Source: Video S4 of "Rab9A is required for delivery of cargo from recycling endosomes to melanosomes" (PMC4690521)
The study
The authors use cultured mouse melanocytes to ask what the small GTPase Rab9A, and proteins thought to act with it (BLOC-3, Rab38, Rab32, VARP), do in membrane traffic between recycling endosomes and melanosomes, the pigment organelles. They compare wild-type cells, shRNA knockdowns and mutant cell lines.

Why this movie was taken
It is one of a set of live recordings of the same marker in different cells; this one shows immortal melan-le melanocytes, which lack the HPS4 subunit of BLOC-3. The cells were transiently transfected with GFP-STX13 (green), a SNARE protein of recycling endosomes, and filmed about 48 h later at 37°C on an Olympus IX81 inverted fluorescence microscope with a CCD camera. Single panel, GFP only; the printed label gives the cell line and marker. The white box marks a region of interest, probably the one enlarged in a figure. The methods describe streams of 3–5 min; the frame interval for this file is not given, and there is no clock or scale bar.

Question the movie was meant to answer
What are the shape, size and behaviour over time of the GFP-STX13 structures in cells lacking BLOC-3?

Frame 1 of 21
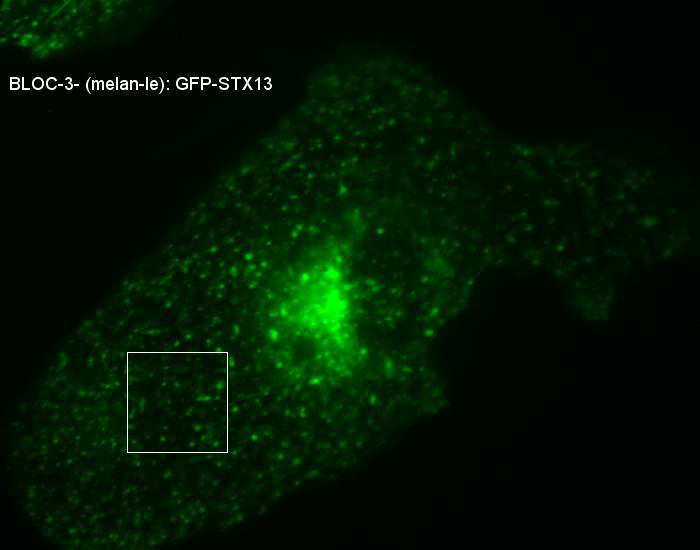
This melanocyte routes membrane from recycling endosomes to two main destinations: the plasma membrane and maturing melanosomes. In wild-type melanocytes, other work shows recycling endosomes extending thin tubules along microtubules that contact melanosomes and deliver pigment enzymes, with STX13 acting as a SNARE in the fusion step. BLOC-3 (HPS1–HPS4) activates Rab32 and Rab38 [PMC3502862], and VARP is one of their effectors [PMC4059916]. This cell lacks HPS4 and so has no functional BLOC-3; the movie tests whether STX13 membranes can still form and maintain long tubules.

At this moment the cell holds STX13 in two pools. Hundreds of separate carriers fill the cytoplasm out to the edge, mostly puncta with a few short rods, including some in the boxed region; I see no extended tubular network. A dense pool sits near the cell centre, probably the pericentriolar recycling compartment, perhaps with Golgi signal from newly made protein. Its brightness also includes out-of-focus light from the thicker cell centre, which could hide tubules there. The partly visible neighbour, presumably of the same line, does contain one straight, fine STX13 line running out of view, probably a tubule.

Short, separate carriers would fit poor tubule formation or stability, but one frame cannot show this, nor whether some puncta are lysosomes that have received STX13, since neither lysosomes nor melanosomes are labelled.

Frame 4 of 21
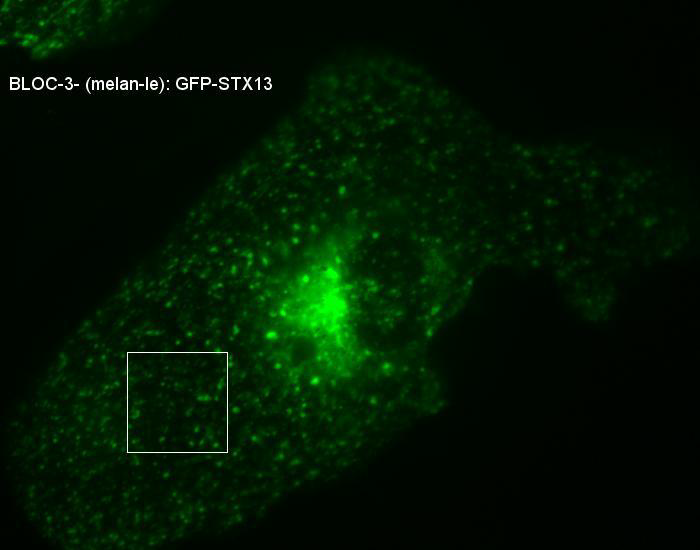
The cell keeps its STX13 membranes as separate carriers, and no carrier visibly grows into a long tubule. Most carriers barely move between frames: in the outer cytoplasm about four in five puncta have a counterpart in nearly the same place in the next frame, far more than chance, and about two in three still do three frames later. Tethering, docking on unseen organelles or crowding would all hold them like this. The remainder shift, appear or vanish, which fits motor-driven movement or drift in and out of focus; with an unknown frame interval I cannot tell these apart or give speeds.

In the boxed region a short rod persists throughout, and a nearby punctum looks slightly elongated by the end. So short elongated membranes do exist without BLOC-3, but they stay short here. In the neighbouring cell the straight STX13 line also holds its place.

The central pool holds its position beside a dim oval area, probably the nucleus, which supports a pericentriolar identity. One large punctum at its edge becomes brighter and wider, perhaps two carriers meeting, though a focus change would look the same.

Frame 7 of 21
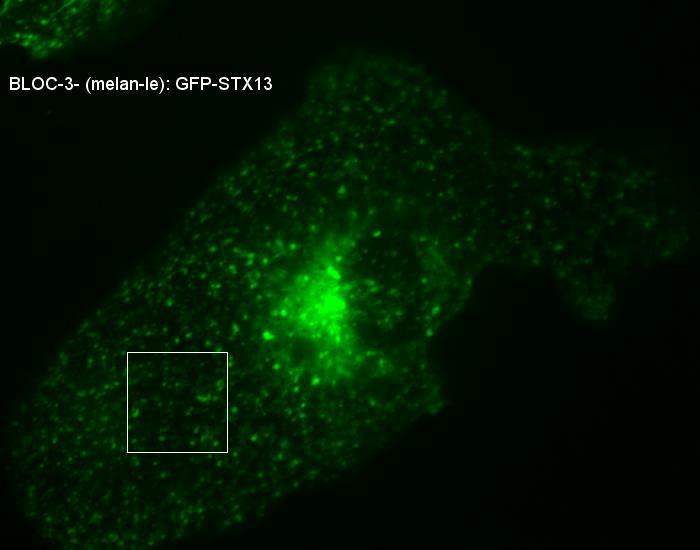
The cell can still draw STX13 membrane into thin extensions, but here they stay short. Just outside the central pool, on the side away from the nucleus, a fine straight thread appears among several puncta by frame 6; in frame 7 it reaches from beside one punctum toward the next. It is probably a short tubule leaving a recycling endosome along a microtubule, though aligned or fast-moving puncta could look similar.

The partly visible neighbouring cell gives the stronger case: its straight STX13 line, longer than any rod in the main cell, is still there through frame 7 and ends near a bright punctum. If that cell is the same line, loss of BLOC-3 does not abolish tubules, and the puncta-rich pattern may reflect fewer, shorter or less stable ones.

In the boxed region the rod persists and bends slightly without becoming a long tubule. The large punctum beside the pool stays in place while its outline alternates between rounder and elongated, so the possible meeting of carriers is not supported as fusion. The pool itself is stable, and the small peripheral carriers rearrange slowly, most keeping their places from one frame to the next.

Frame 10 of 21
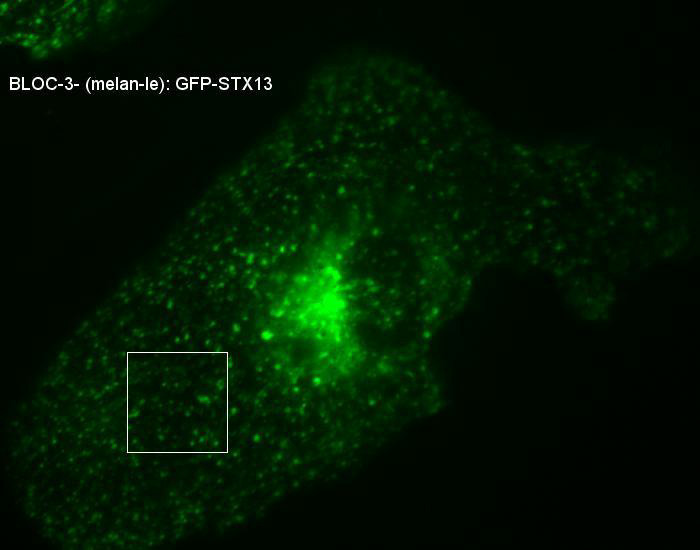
The cell keeps remodelling its STX13 membranes on a small scale without building a lasting tubular network. The fine thread beside the central pool shrinks to a short segment next to one punctum in frames 8–10. If it was a tubule, it probably retracted or broke. Where it ran, puncta now form a broken row: two bright ones stand side by side at the pool end by frame 8, in line with others farther out, probably along one microtubule. Just beyond the row a short slanted chain becomes distinct by frame 8 and stays, either a short beaded tubule or a few tethered carriers.

In the boxed region the rod persists but is shorter and more compact by frame 10; image sharpness does not drop, so retraction or tilting explains this better than focus. The large punctum stays in place and ends rounder, as a tethered or docked endosome would. Two smaller puncta near it close up until they cannot be told apart by frame 9, which could be contact, fusion or one fading.

Short streaks remain along the nuclear side of the pool, so some membrane there is still elongated. The neighbouring cell's straight line also survives to frame 10. The pool is stable, so any exchange with the peripheral carriers is probably near balance, although this signal cannot show flux directly.

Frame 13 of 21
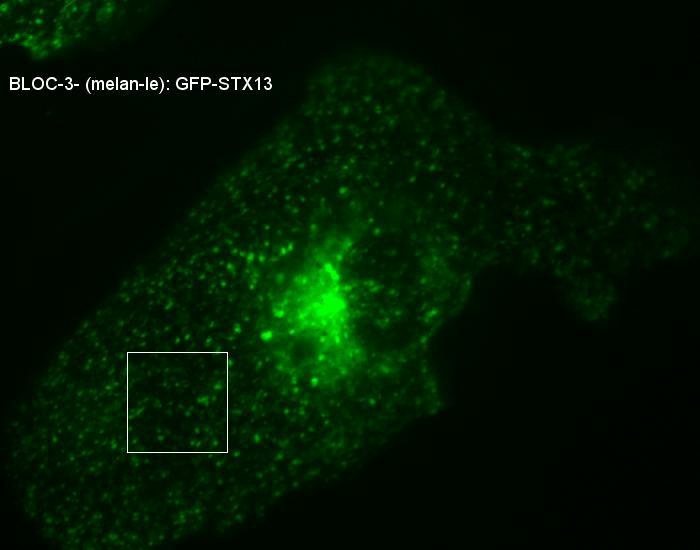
The cell keeps its STX13 membrane in short, separate carriers, and again none grows into a long tubule. The broken row beyond the pool, on the side away from the nucleus, persists, and its two pool-end puncta draw together until by frame 13 they look like one short slanted rod. They are probably two carriers approaching on one microtubule; a link between them too thin to resolve is possible. A faint short piece still lies between the row's members, so the earlier thread is not settled as tubule or aligned puncta. The slanted chain just beyond the row keeps its place and length, so a short elongated element can be stable here.

The large punctum stays in place but changes outline again, ending elongated, so its rounder shape in frame 10 was not a lasting state. A tethered endosome could do this by budding and retracting small extensions, or two neighbouring endosomes could be shifting against each other; fusion is not shown.

In the boxed region the short rod persists without lengthening. In the neighbouring cell the straight line weakens through frames 11–12 and can no longer be followed by frame 13, so the longest tubule candidate in the field retracts, breaks, shifts or leaves focus. The central pool and its nuclear-side streaks remain.

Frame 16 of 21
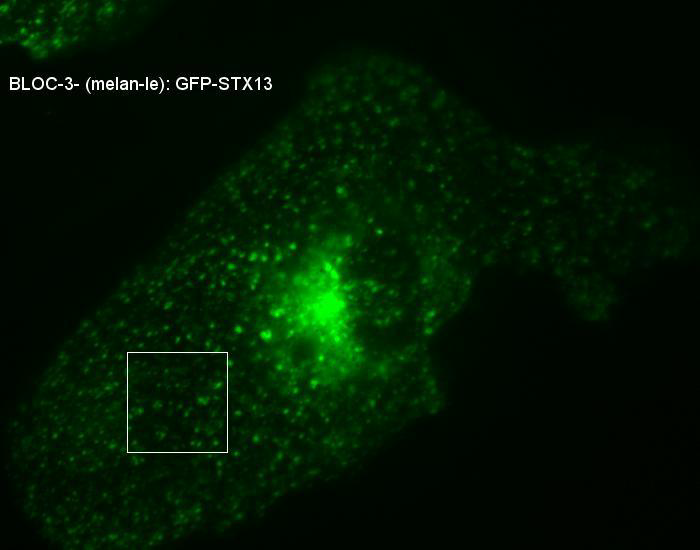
The cell's STX13 membranes stay as short, separate carriers, and the clearest change is one carrier moving along the broken row. The two pool-end puncta that had drawn together into a slanted rod are separate again by frame 14. The inner one then moves away from its partner toward the next row members, so that their spacing in frame 16 is about half as large again as in frame 14. The pair had been two puncta before they met, so carriers touching and parting, or travelling on one microtubule, explain this better than a tubule dividing.

The other members of the row hold nearly the same positions with no clear thread between them. They therefore look more like paused or tethered carriers than beads on a tubule, although a very faint link cannot be excluded. The slanted chain beyond the row still neither moves nor lengthens.

The large punctum beside the pool again changes outline without leaving, ending compact and lobed, as a tethered endosome or a close pair would. In the boxed region the rod persists as a compact, bent element, clearly stubbier than at the start, while the punctum near it is now somewhat elongated. The central pool and its nuclear-side streaks persist, so remodelling remains local.

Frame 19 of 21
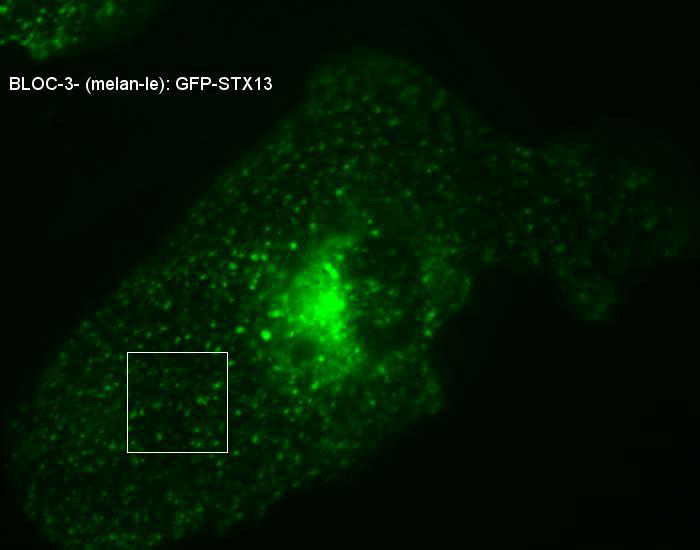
The cell keeps its STX13 membrane in short, separate carriers, and the row beside the central pool now looks less like one continuous tubule. The inner punctum that had moved toward the row fades nearly where it stands, dim in frame 17, faint in 18 and almost gone in 19, while its partner and the nearest row members stay in place and bright. That independent behaviour fits separate carriers. Fading in place suggests one leaving the focal plane, or spreading its STX13 into an unlabelled organelle, more than a quick departure along a microtubule; no fusion is visible.

Just below the row, the short slanted chain persists, looking rod-like in frames 17–18 and beaded in frame 19. It may be a short tubule with swellings or a few tethered carriers, and it does not lengthen. Frame 18 also gives many puncta a similar slight stretch, probably from drift or focus, so its fine streaks around the pool are weak evidence for new tubules.

The large punctum stays put and ends compact. The boxed rod continues to shorten slightly, while the elongated punctum near it stays elongated. Short elongated membranes therefore survive without BLOC-3, but no long tubule extends here.

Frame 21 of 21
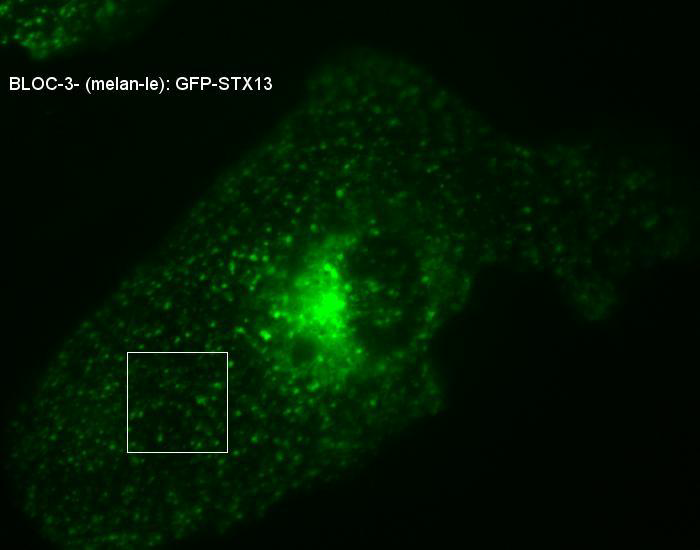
The cell ends the recording with its STX13 membranes still reshaping locally, not building a network. The large punctum beside the pool changes from compact in frame 19 to elongated, with a hint of two lobes, in frame 21, while its smaller neighbour also stretches. Both stay in place, as tethered endosomes putting out brief extensions would, or as close pairs shifting against each other. Near the outer end of the broken row, a round punctum becomes a short rod by frame 21. The slanted chain below still persists but does not lengthen, and the bright punctum nearest the pool dims and shifts. Many peripheral puncta also look fainter, yet the cell's total STX13 signal does not fall, so focus is a likelier cause than bleaching.

The boxed rod has contracted to a nearly round element, about three times as long as wide at the start and less than one and a half times now. The central pool holds its position. Across the movie, this BLOC-3-deficient cell keeps slowly rearranging and tethered carriers and forms short rods, but no long, lasting tubule is seen. That is compatible with a defect in tubule extension or stability but does not show one; that needs the same measure in wild-type and rescued cells.

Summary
Recycling endosomes sort membrane to the cell surface and, in melanocytes, to maturing melanosomes. Other work in wild-type melanocytes shows thin STX13-positive tubules reaching melanosomes; BLOC-3 activates Rab32 and Rab38 [PMC3502862], which bind VARP as an effector [PMC4059916]. This cell lacks BLOC-3. Throughout frames 1–21 (no clock or frame interval), it kept STX13 in a dense pool beside the nucleus, probably the pericentriolar recycling compartment, and in hundreds of separate puncta and short rods reaching the cell edge. Most carriers kept their place from one frame to the next and rearranged gradually: in the outer cytoplasm about 80% of puncta had a counterpart in place one frame later, and about 35% after twenty.

A fine thread beside the pool appeared in frames 6–7 and shrank to a short segment by frames 8–10. A broken row of puncta lay along its path from frame 8; its two pool-end members drew together by frame 13, parted by frame 14, and the inner one moved toward the row and faded by frame 19. A short slanted chain beside the row lasted from frame 8 to the end. The boxed rod contracted from about three times as long as wide to nearly round. The large punctum beside the pool changed outline repeatedly without leaving. No long, lasting tubule formed in this cell, but the neighbouring cell held a straight STX13 line for about ten frames.

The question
Without BLOC-3, this cell's STX13 structures are mostly small, separate puncta with some short rods. They rearrange slowly, larger ones stay in place and change outline, and none becomes a long, lasting tubule. The thread in frames 6–7 and the lasting slanted chain are the main exceptions, and the neighbour's line suggests tubules are not abolished.

The movie answers partly. Shape is clear at this resolution, but absolute size and speed cannot be given without a scale bar or frame interval. Bright central signal and changing focus could hide fine tubules. The paper's wild-type recording is also dominated by separate puncta, with a similar share (about a fifth) at least twice as long as wide; its boxed region does show faint curved threads, clearest around frames 9–12, that this cell's box lacks. One cell of each kind cannot attribute that difference to BLOC-3; many cells and HPS4 rescue are needed.

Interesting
1. The large punctum beside the pool stays in place while alternating between compact and elongated or lobed (frames 7, 13, 16, 21). It could be a tethered endosome whose extensions repeatedly fail, or two adjacent endosomes. I am confident it persists, unsure why. Super-resolution imaging with lysosome and melanosome markers, or correlative electron microscopy, would distinguish these.

2. Puncta align in a row from frame 8, where a thread had been, yet its members behave independently: two meet and part, and one moves and fades while the rest stay. They may be carriers paused on one microtubule, or remnants of a broken tubule. Confidence is moderate for separate carriers, low for origin. Faster imaging with labelled microtubules, before and after nocodazole, would test this.

3. The partly visible neighbouring cell holds a straight STX13 line, longer than any rod in the main cell, in frames 1–10; it weakens in frames 11–12 and is lost by frame 13. Tubulation may vary between BLOC-3-deficient cells, perhaps with GFP-STX13 expression level. I am confident the line is there, less so that it is a single endosomal tubule or why it goes. Measuring tubule length against expression across many cells, with z-stacks, would test it.

4. BLOC-3 and Rab38 are also reported to regulate tubular carriers that leave melanosomes and recycle the SNARE VAMP7 [PMC12832920]. Any tubule defect on recycling endosomes could therefore be indirect, a guess that imaging STX13 and VAMP7 together in rescued cells would test.

